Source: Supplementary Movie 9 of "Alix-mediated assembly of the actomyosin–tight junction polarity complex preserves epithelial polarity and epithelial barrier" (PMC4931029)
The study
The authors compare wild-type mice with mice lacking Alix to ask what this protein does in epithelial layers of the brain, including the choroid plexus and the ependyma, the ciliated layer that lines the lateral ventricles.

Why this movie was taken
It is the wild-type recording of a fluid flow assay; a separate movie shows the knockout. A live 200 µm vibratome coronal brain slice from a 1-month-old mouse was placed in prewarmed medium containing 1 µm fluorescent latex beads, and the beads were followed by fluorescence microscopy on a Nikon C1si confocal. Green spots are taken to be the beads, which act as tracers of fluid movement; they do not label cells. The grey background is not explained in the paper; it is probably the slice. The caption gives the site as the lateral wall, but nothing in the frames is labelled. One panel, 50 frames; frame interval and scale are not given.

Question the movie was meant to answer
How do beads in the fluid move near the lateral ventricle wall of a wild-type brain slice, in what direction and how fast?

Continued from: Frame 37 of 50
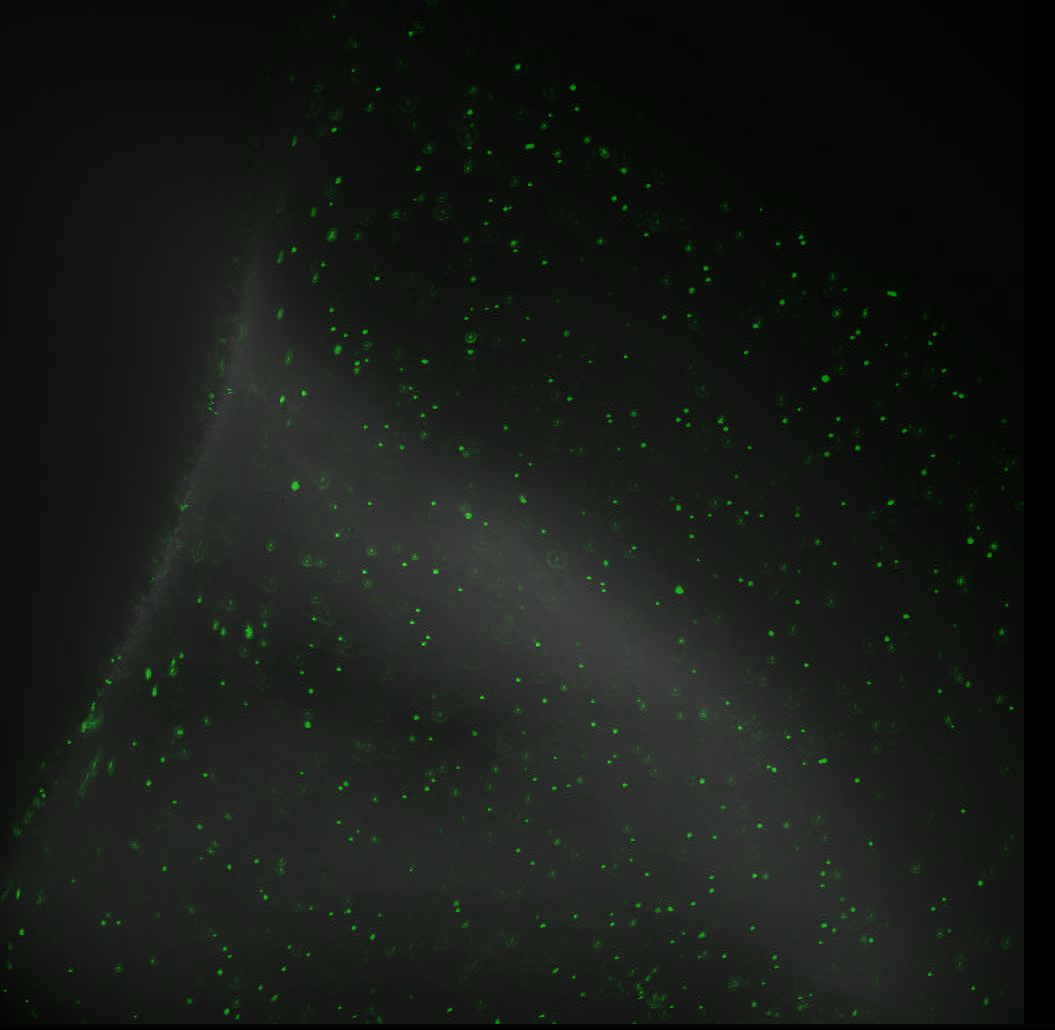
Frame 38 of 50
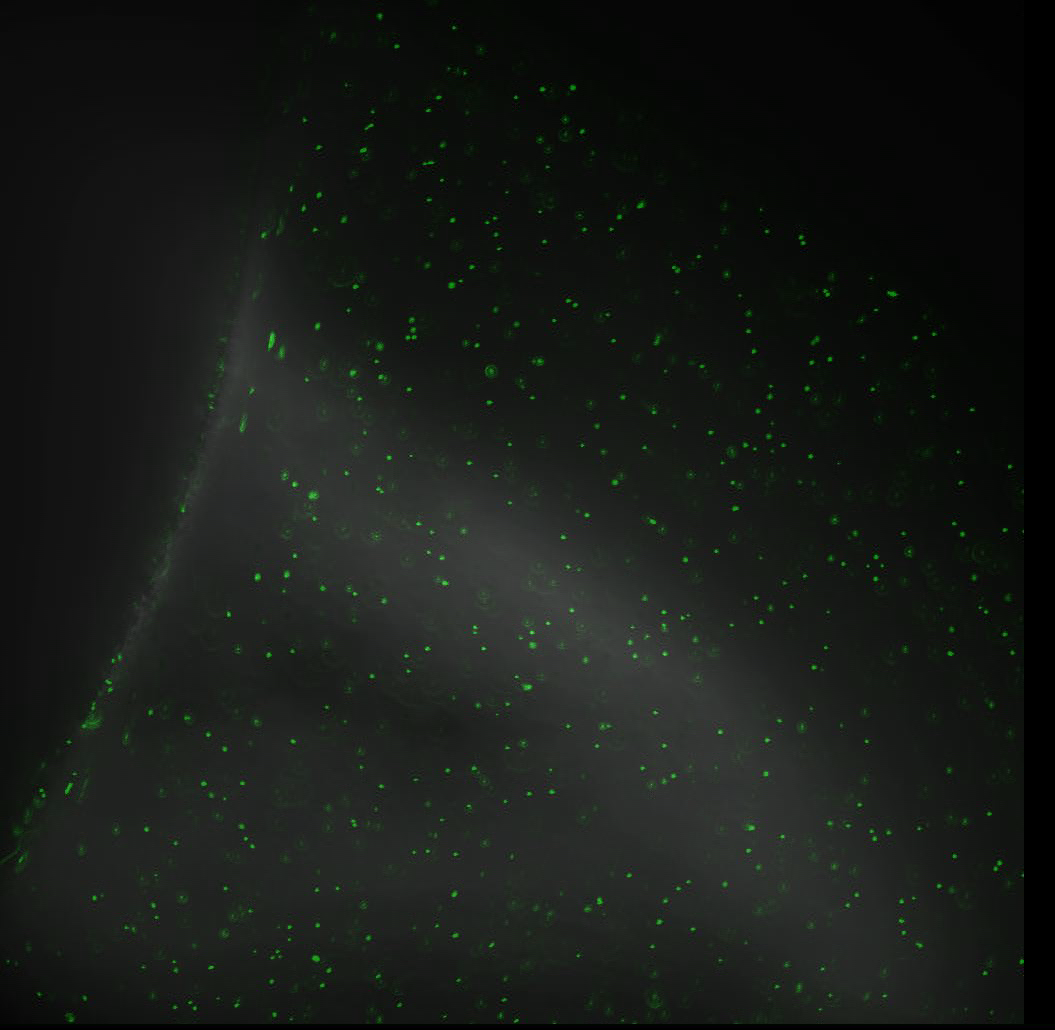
The ependyma probably still drives its near-wall stream, and every bright streak has changed place. The wall-parallel streaks just past the stuck clump have thinned out, and streaks now lie farther on, including a curved one at the lowest visible stretch. The elongated beads above the clump have gone, and a short bright streak lies past it. Along the upper wall, bright streaks lie close to the surface, lower than some of the drawn-out beads seen before. Carriage toward the lower end would explain these changes, but new beads entering the focal plane would do so equally well. The streaks are also so long that a bead could cross much of the visible wall in one interval, in which case short steps would link the wrong beads.

The strip between the middle wall and the clump is now nearly bare, as happens by chance with so few tracers. The thick layer I suggested at the upper wall is less evident, as beads slightly farther out are mostly compact. The clump and several far-side beads stay fixed; a wall-guided dish current remains possible, and speed cannot be calibrated.

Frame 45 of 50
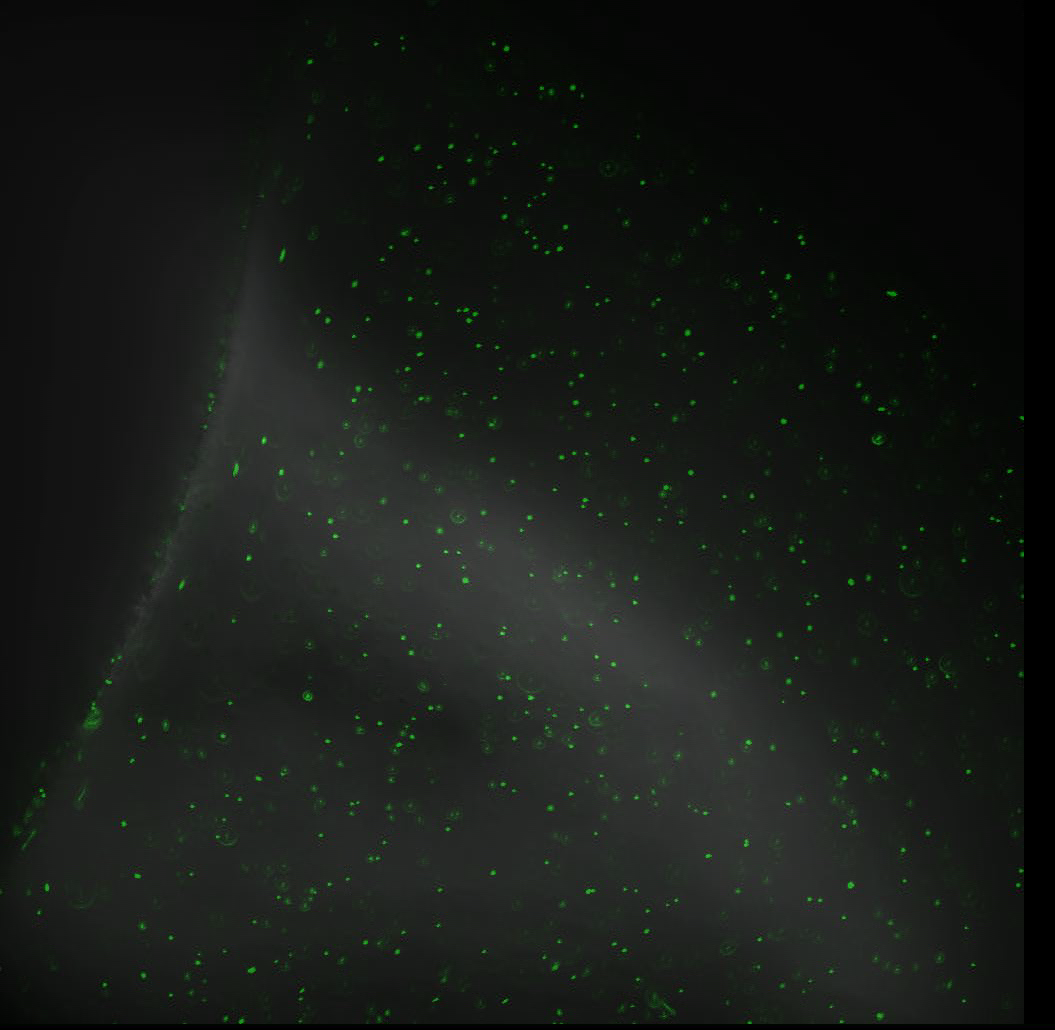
The ependyma probably kept fluid moving along the wall, but an isolated streak near the lower end does not settle its direction. A streak lay just past the stuck clump, and one interval later a brighter one lay in almost the same place. In the next frame a similar streak lay farther along, and in the one after that a thin streak lay at nearly the same level, closer to the border. If one bead had been carried steadily, it should not have paused and then jumped, so these are more likely separate beads, or beads briefly delayed near the surface. Later, a bright streak appeared along the lower-middle wall and was gone by now, though I cannot tell where it went.

Single elongated beads now lie beside the upper, middle and lower-middle wall, each tilted with the local surface, so the flow still follows the wall along most of its length.

Some small spots on the border past the clump have stayed put throughout, so they are attached beads and not part of the stream. Oblique beads at the lower edge keep a dish current possible; direction stays possible and speed uncalibrated.

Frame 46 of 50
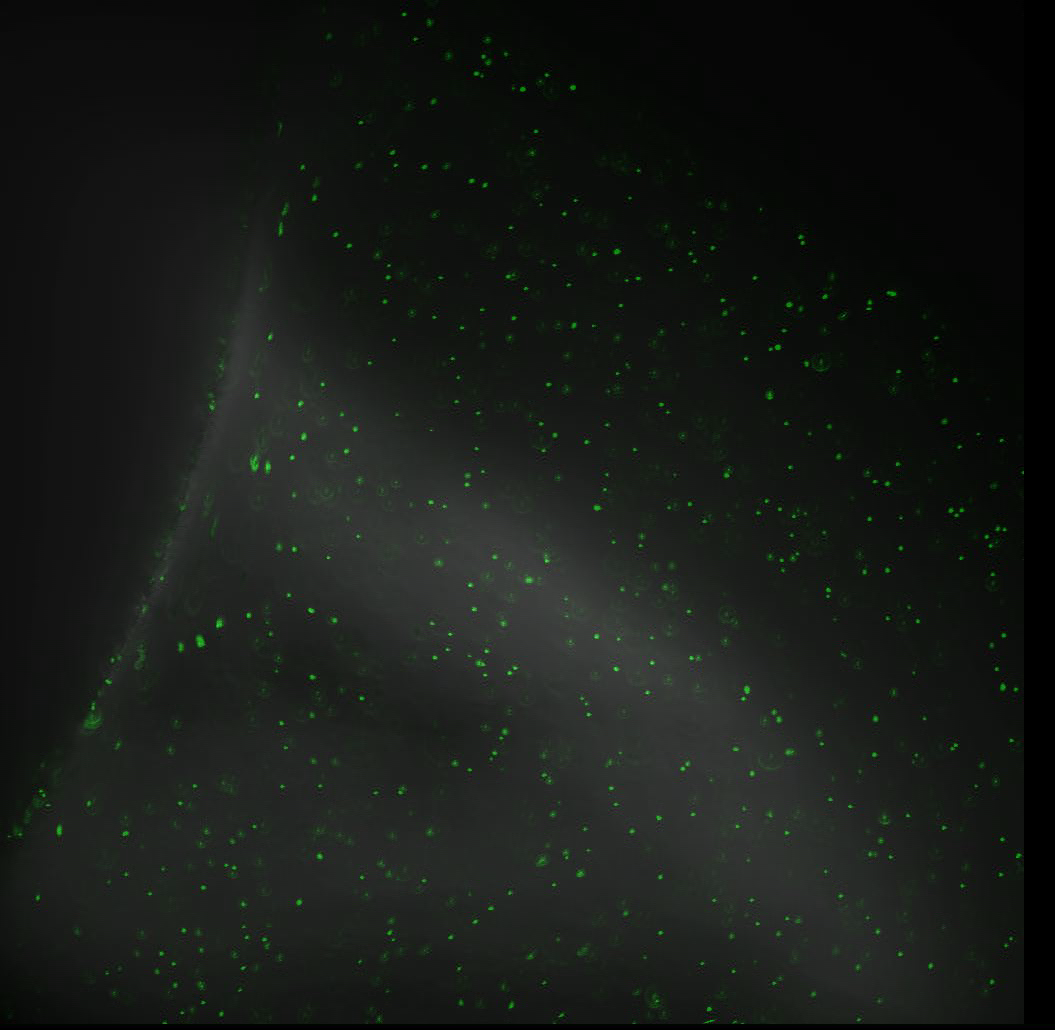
The ependyma probably keeps the fluid beside it moving, and fresh beads have entered the stream. The three isolated streaks on the upper, middle and lower-middle wall have all left their places. Faint or drawn-out beads now lie on either side of where they were, with different brightness and shape, so none can be paired securely and these two frames do not show a direction.

A bright pair off the middle wall and a row off the lower-middle wall have also appeared. The row slants away from the surface, across the wall-parallel flow, so it is more likely several beads than one recorded repeatedly along its path. Its inner beads look thicker and more drawn out than the compact outer ones, weak support for a fast surface layer dragging on slower fluid.

The clump, attached border beads and several far-side beads stay fixed while open-fluid beads rearrange. A dish current remains possible, and speed cannot be calibrated.

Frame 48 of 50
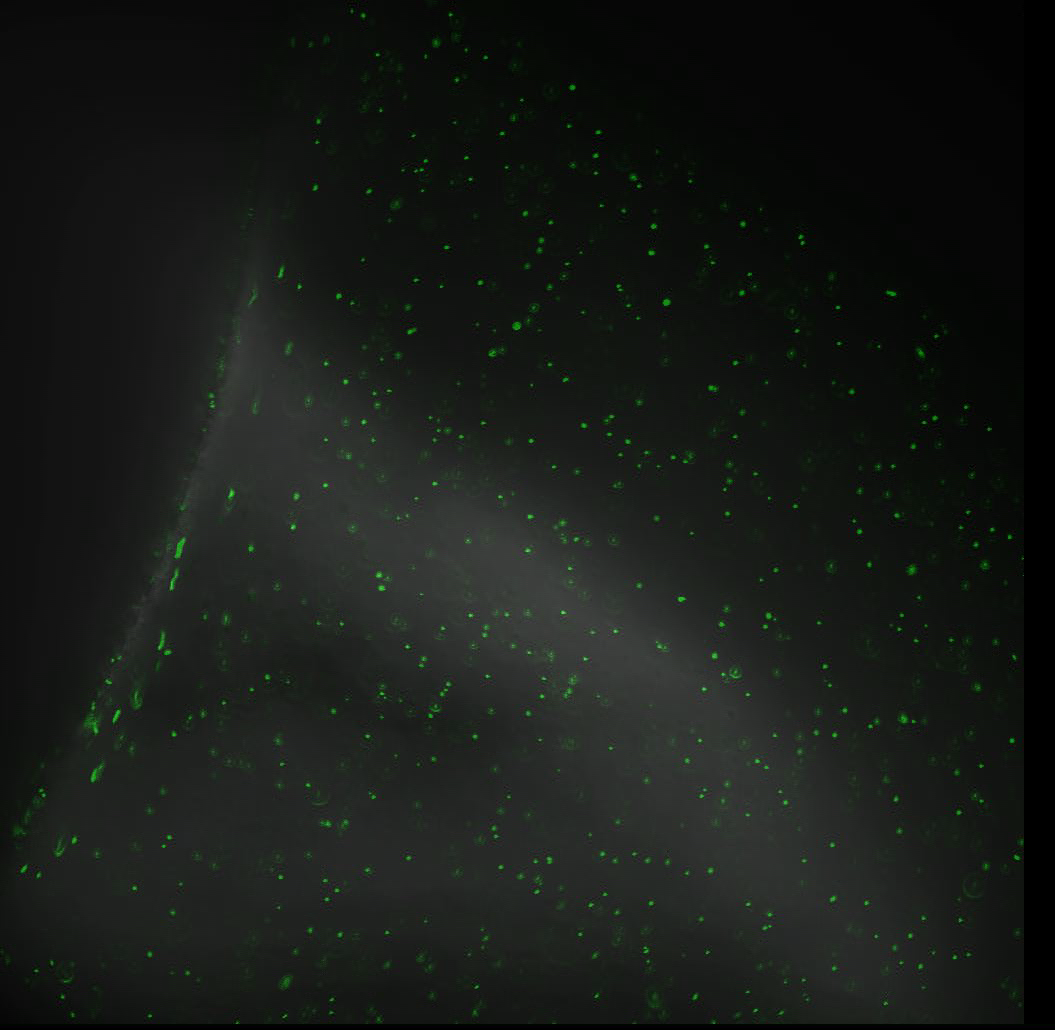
The ependyma probably still drives fluid along its surface, and the near-wall stream is now filled with beads. First the bright pair and the slanting row left their places, while small streaks gathered along the middle and lower-middle wall. One interval later, a chain of bright, wall-parallel streaks runs from the lower-middle wall past the stuck clump. Carriage of the first group toward the lower end would explain that order, but one bright bead off the middle wall has no obvious source. If it is the one seen there before, it moved the opposite way, so matching remains insecure and direction only possible.

With tracers plentiful again, the gradient can be retested: beads nearest the cells are long, those a little farther out shorter, and most beyond compact. That is better support than last time for a fast surface layer dragging on slower fluid. The long streaks are stretched in the same sense all along the chain, so these beads probably share one direction even though it cannot be named from their positions. The clump and several far-side beads remain fixed; a wall-guided dish current is not excluded, and speed stays uncalibrated.

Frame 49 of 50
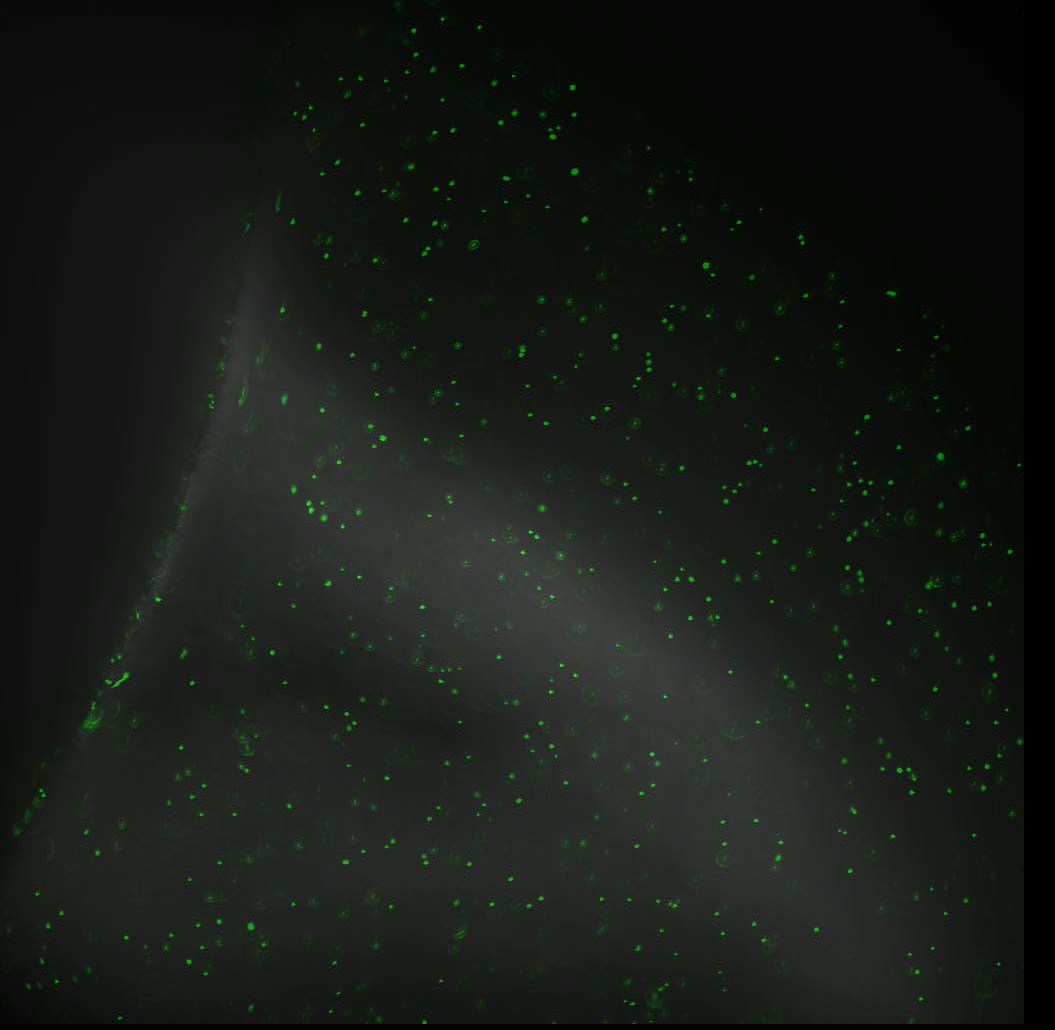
The ependyma probably carried the chain of bright streaks away: those along the lower-middle wall and past the stuck clump have gone within one interval, leaving that strip almost bare. One bright streak now lies just above the clump and could be a bead from the chain, but it slants more steeply away from the surface than the wall itself. Flow deflected around the clump, or a cilium-jostled bead, could tilt it.

The rest of the chain does not reappear farther along. Streaks this long suggest that beads move a large distance while one image is scanned, so whole groups could leave the visible wall between frames; leaving the focal plane would look the same. Either way, short steps between frames are poor guides to where these beads went. At the upper wall, two drawn-out beads lie a little below similar ones in the last frame, but replacement by other beads is just as likely, so direction stays unresolved from positions. The clump, attached border beads and several far-side beads have not moved; a dish current remains possible and speed uncalibrated.

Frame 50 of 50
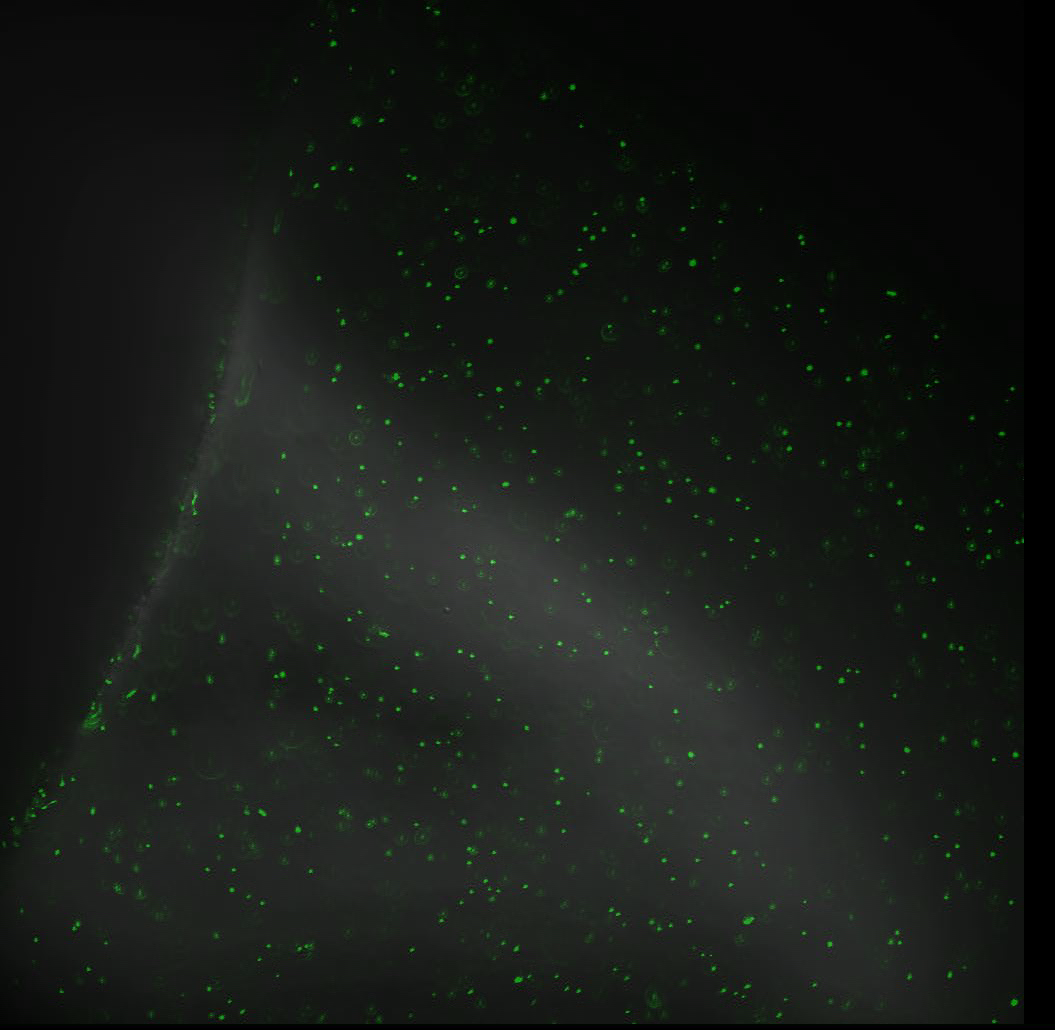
The ependyma probably keeps the fluid along its surface moving to the end of the recording. The slanting streak above the stuck clump has gone from its place. A shorter, similarly tilted one lies beside the clump, and several short streaks have gathered past it. They could be beads carried toward the lower end, but a bright, kinked streak has also appeared against the middle wall with no clear source upstream.

On the upper-middle wall, an elongated bead sits almost where one lay before. It may be briefly held, or replaced by another bead from a faint streak just above. Either way, steps between frames are not uniform and cannot be used as a speed.

The clump and far-side beads never moved while the open fluid rearranged. Overall, the movie supports fast transport along the wall in wild type, with slower fluid outside it. The consistent stretching of near-wall beads suggests one shared direction, toward the lower end if the image was scanned from the upper end downward, which is not stated. Ciliary drive remains an inference, and speed is uncalibrated.

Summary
The lateral wall is lined by ependyma, whose coordinated cilia are known from other work to drive fluid along the surface. Here the cilia are unresolved, so ciliary drive is inferred from beads. Tracers filled the fluid up to a sharp border, probably the ependymal surface. Throughout the 50 frames, free beads close to it were drawn out along the wall, and this faded steadily into the open fluid. A clump and some border beads never moved, which rules out slice drift.

Near-wall beads were few, and their number varied only as much as chance predicts, so emptying and refilling of a strip (frames 19–21 and 48–49) does not report changes in beating. Groups that seemed to step toward the lower end (frames 23–25 and 36–37) are no commoner than matches between unrelated frames, and frames 28–32 and 39–42 do not fit them. Free beads in the open fluid also changed places completely from one frame to the next, so motion was not confined to the wall. In the knockout recording, by contrast, most beads can be followed, moving well under 1% of the frame width per frame, and beads beside its wall are not stretched. This fits slower flow there if the frame intervals, which are not given, are similar.

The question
The movie answers this partly. Near the wild-type wall, beads move along the surface: about nine in ten clearly elongated beads in the nearest layers lie within 25 degrees of it (clear in frames 12, 21, 38 and 48). They are stretched about 1.7 times compared with compact beads and are about half as dense as in the open fluid. Together these point to one consistent direction, because scanning stretches and thins out objects that move along with it (the stretching is shown for blood cells in PMC6610068). If the image was scanned from the upper end downward, the usual order but not stated here, the stream runs toward the lower end. Step matching gives only a weak excess that way, in the layer closest to the cells, and not in the layers just outside. Direction is therefore only probable and its anatomical meaning unknown, because the slice is unlabelled. Speed cannot be given without scale and interval, but such stretch would mean that a bead covers roughly 40% of the frame height during one scan, if each image was made in a single pass. Flow is fastest near the wall. A dish current is not excluded.

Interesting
1. Beads in the middle of the open fluid are slightly squat compared with those farther out and with the knockout (in all five blocks of ten frames). If near-wall beads move with the scan, these probably move against it, as return flow in a confined space would. The shape difference is fairly certain, its cause less so. Repeating the recording with the scan reversed, or with fast camera imaging, would test it.

2. Beads close to the surface were sometimes kinked, forked or curved (frames 11, 17, 28 and 50), perhaps jostled by individual cilia or caught in small eddies. Confidence is low, since scanning and aggregates can do this. High-speed imaging of beads and cilia together, before and after stopping beating, would tell.

3. Beads at the lower edge of the fluid were slanted obliquely on average throughout the movie (long streaks in frames 11, 17, 21 and 31), which could be return circulation or a dish current. The persistence is fairly sure, the origin unknown. Stopping cilia, rotating the slice and tracking beads in a tissue-free dish would separate them.

